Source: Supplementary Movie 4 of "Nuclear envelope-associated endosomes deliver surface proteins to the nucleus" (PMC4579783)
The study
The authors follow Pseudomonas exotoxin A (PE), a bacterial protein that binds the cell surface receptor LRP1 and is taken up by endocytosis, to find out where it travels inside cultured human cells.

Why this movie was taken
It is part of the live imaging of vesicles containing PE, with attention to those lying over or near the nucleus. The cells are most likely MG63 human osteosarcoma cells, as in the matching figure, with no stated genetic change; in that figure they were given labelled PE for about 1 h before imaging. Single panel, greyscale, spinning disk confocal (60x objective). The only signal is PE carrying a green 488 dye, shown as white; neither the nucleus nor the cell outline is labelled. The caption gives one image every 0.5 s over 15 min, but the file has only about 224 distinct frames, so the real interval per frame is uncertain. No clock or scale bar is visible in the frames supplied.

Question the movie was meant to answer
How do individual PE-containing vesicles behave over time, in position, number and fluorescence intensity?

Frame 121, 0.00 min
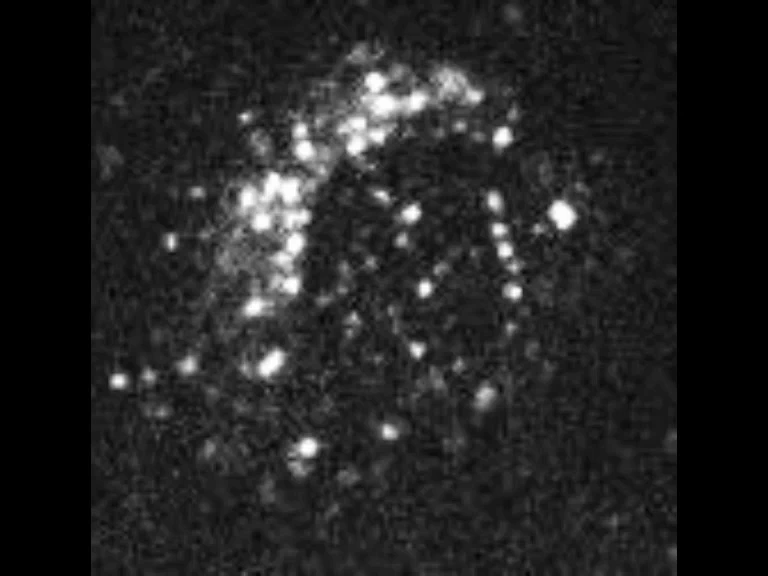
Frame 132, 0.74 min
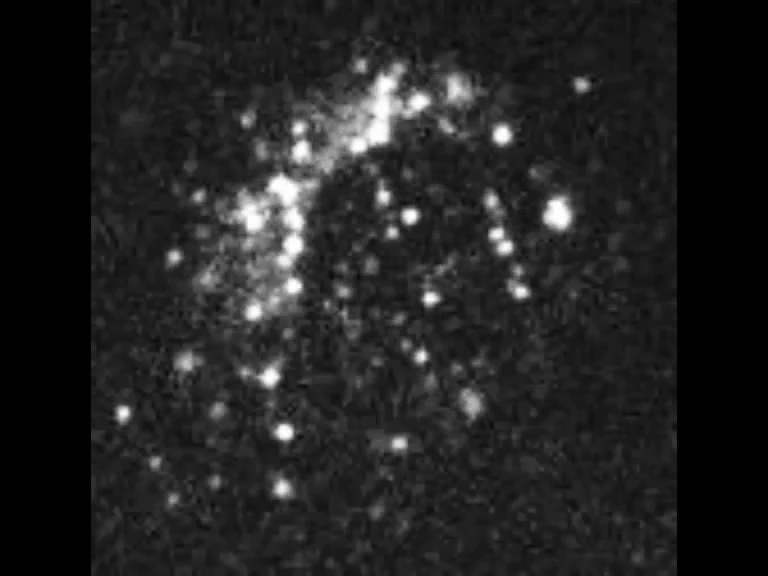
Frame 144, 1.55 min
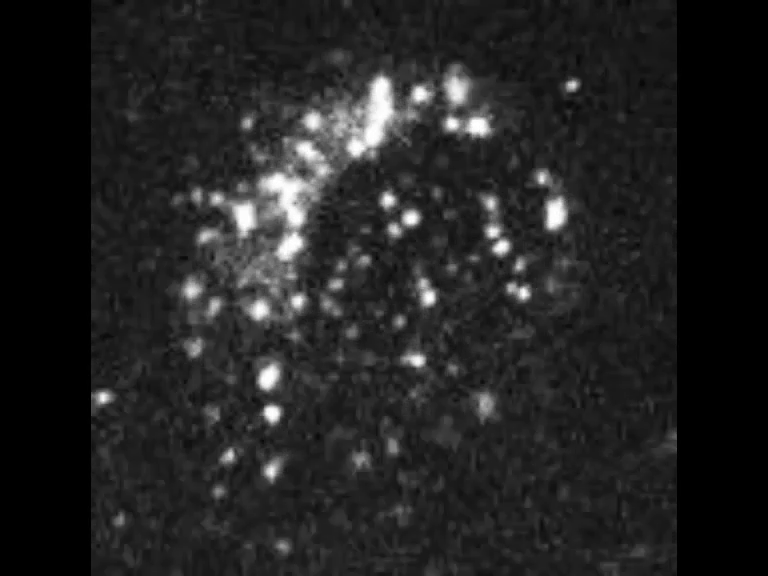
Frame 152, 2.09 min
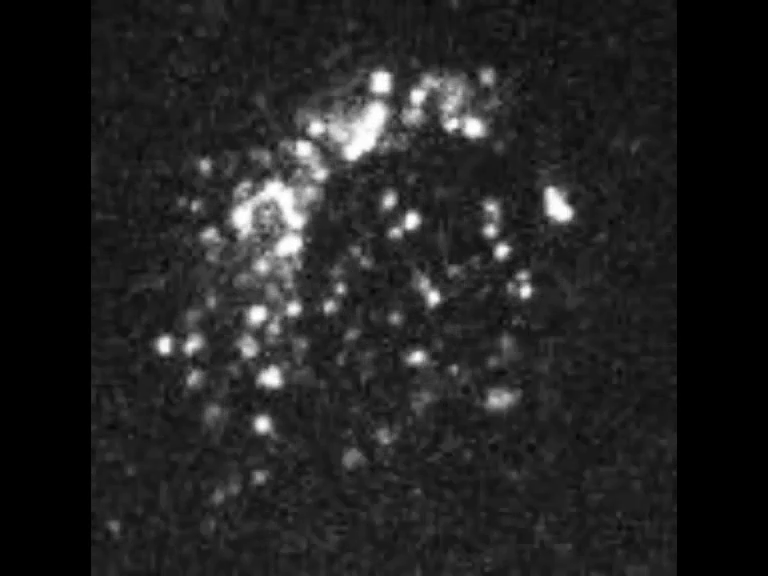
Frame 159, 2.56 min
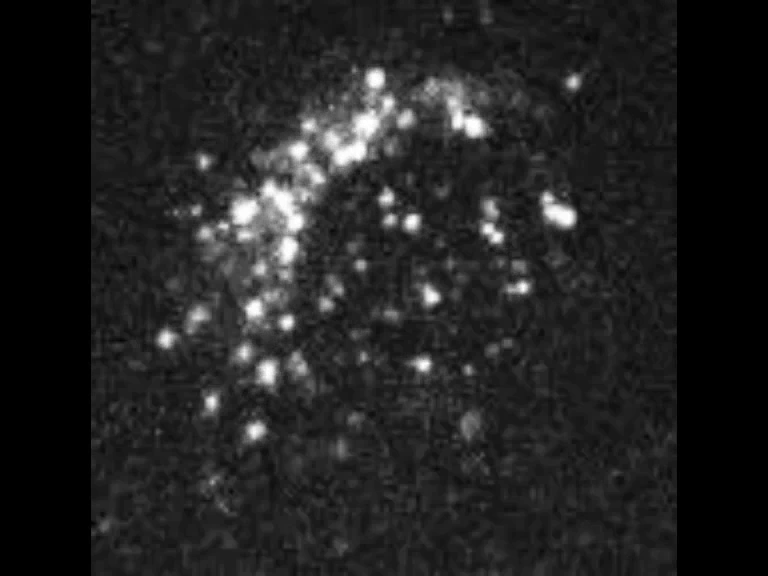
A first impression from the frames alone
The crescent's lower arm slowly withdraws from the oval, straightening the perinuclear border. Seen in frames: at 0.00-0.40 min the brightest bodies on the inner edge of the lower arm stand almost as a vertical wall facing the vesicles over the oval. The innermost bright bodies at that level lie progressively farther out at about 2.6, 5.5, 10.2, 12.4 and 14.8 min. By the end the inner edge is a straighter oblique line, displaced by roughly one to two vesicle widths by eye. The anchored vesicle below the trio barely shifts and the file does not move the same way, so whole-field drift is a poor explanation. The notes record that the crescent persists but not this one-way trend. Inference: the nucleus may change shape, the pericentrosomal compartment may be repositioned, or the innermost carriers may be removed selectively. Bleaching of the innermost spots could mimic it, and spot identities change over time.

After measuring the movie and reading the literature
Endosome crescent's edge gains a local notch
In one cell followed for 15 minutes, the inner edge of a crescent of toxin-filled endosomes did not draw back as a whole: only 3 of 14 measured positions on its lower arm moved outward by more than one vesicle width, leaving a local gap where individual bright endosomes had shifted.

The first reader saw the lower arm of a crescent of PE-loaded endosomes draw back steadily from the dark oval, leaving a straighter border. I measured that border in all 224 image frames of this one cell. The claim fails as worded: 3 of 14 positions along the arm end more than one vesicle width farther out (16-38 px; vesicle width about 14 px). The other 11 move by 9 px or less, two of them inward. The three are adjacent, and edge positions above and below hardly change, so this is a local notch.

Nor is the change slow and one-way. The lower-edge average does not move outward in the first half, and most of its change comes in the last quarter. The border is more oblique at the end, as the reader saw, but more curved rather than straighter. At the positions with the largest change the traced edge first jumps inward, probably onto a spot over the oval, so those values are the least secure.

What is seen is movement of single bodies. I followed two bright endosomes from the initial wall, and both moved. One sat still until frame 142 and then slipped downward; the automatic follower lost it, so this rests on my eye. The other shifted outward by about 35 px in all, with forward and backward tracking in agreement, while the ridge immediately above ended within 4 px of its start. In the last frames the notch is a dim gap between two remaining bright bodies. I could not assign the late gap to one named vesicle, and the early departure does not match its timing.

Part of the motion is shared. Spots over the oval move about 5-6 px left and all three crescent patches 9-11 px. The 3-5 px left over affect the upper arm too. Saturation early in the movie could add up to 6 px, and one row of the bleach control also moved.

Comparable changes occur elsewhere: 4 of 18 positions on the upper arm's inner edge and 6 of 14 on the lower arm's outer edge change by more than one vesicle width. In the one other cell measured, the perinuclear edge varied by a median 5 px and up to 23 px (90th percentile) per 15 minutes.

Figure 3g shows this cell at both ends of the movie, with the left nuclear outline almost unmoved, and the text reports mobile cytoplasmic endosomes. The cause of the movement, and any nuclear reshaping, are untested: there is no nuclear or centrosome marker. Ordinary rearrangement of vesicles is sufficient.

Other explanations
1) Small nuclear shape change or tilt, or slow repositioning of the whole crescent (about 15%). For: all 3 crescent patches move 3-5 px farther left than the oval, and dy differs by 7-11 px. Against: 11 of 14 lower-arm rows stay within one vesicle width; the upper arm's inner edge has median change +1 px; the authors' hand-drawn outlines in Fig. 3g place the left nuclear edge at about 0.355 and 0.345 of panel width at 0 and 15 min by my reading. Their outline is smaller at 15 min, which does not exclude a shape change. Cannot be tested without a nuclear or centrosome marker.
2) Bleaching, saturation or threshold effects (about 10%). For: saturation can give up to 6 px, one bleach-control row moved, rows 290-300 reach the search limit mid-movie, and spot capping weakens the effect. Against: the gap is visible directly.
3) Focus drift or tilt (about 5%). Sharpness rises 0.232 to 0.256 and spot FWHM falls, so it is not flat; Methods list Perfect Focus. A single plane cannot exclude tilt.
4) Selective removal of the innermost carriers: not shown. Inner strip falls to 0.77 of the bleach-scaled value while the mid strip rises to 1.26, compatible with outward relocation but also with unequal loss.

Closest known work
PMC4579783 (opened): nearest; same movie and cell, with mobile cytoplasmic and largely static nuclear PE endosomes. What is left as new is only a measurement of where this crescent's edge lay in one cell. PMC6721735 (opened, passages): review of the same pathway; rapid linear cytoplasmic endosome motion consistent with motors on microtubules, nuclear ones about three times slower; no crescent edge. PMC10338514 (opened, passages): nuclear shape fluctuations in HeLa cells; bears only on rival 1. PMC7737607 (search abstract only): motors setting endosome positions; background. Five searches returned no report of this edge change; that is a limited search.

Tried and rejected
Radial edges from the oval centre: 5-10 px outward at 120-165 degrees, unstable at 180-225 degrees; replaced by row-wise edges. Registration to the single anchored vesicle was noisy; replaced by the median of oval tracks. One-shot block correlation for the oval was weak (r 0.36-0.49); chained correlation (r at least 0.71) used instead. Greedy tracks may swap identity in the crowded crescent; the (204,290) to (182,299) track is not used as evidence after frame 166. The automatic follower of bead 1 failed. My first account, that the departure of bead 1 explains the late edge retreat, was withdrawn because the timing does not match. Micrometres not used: the printed scale bar may not apply to the movie.

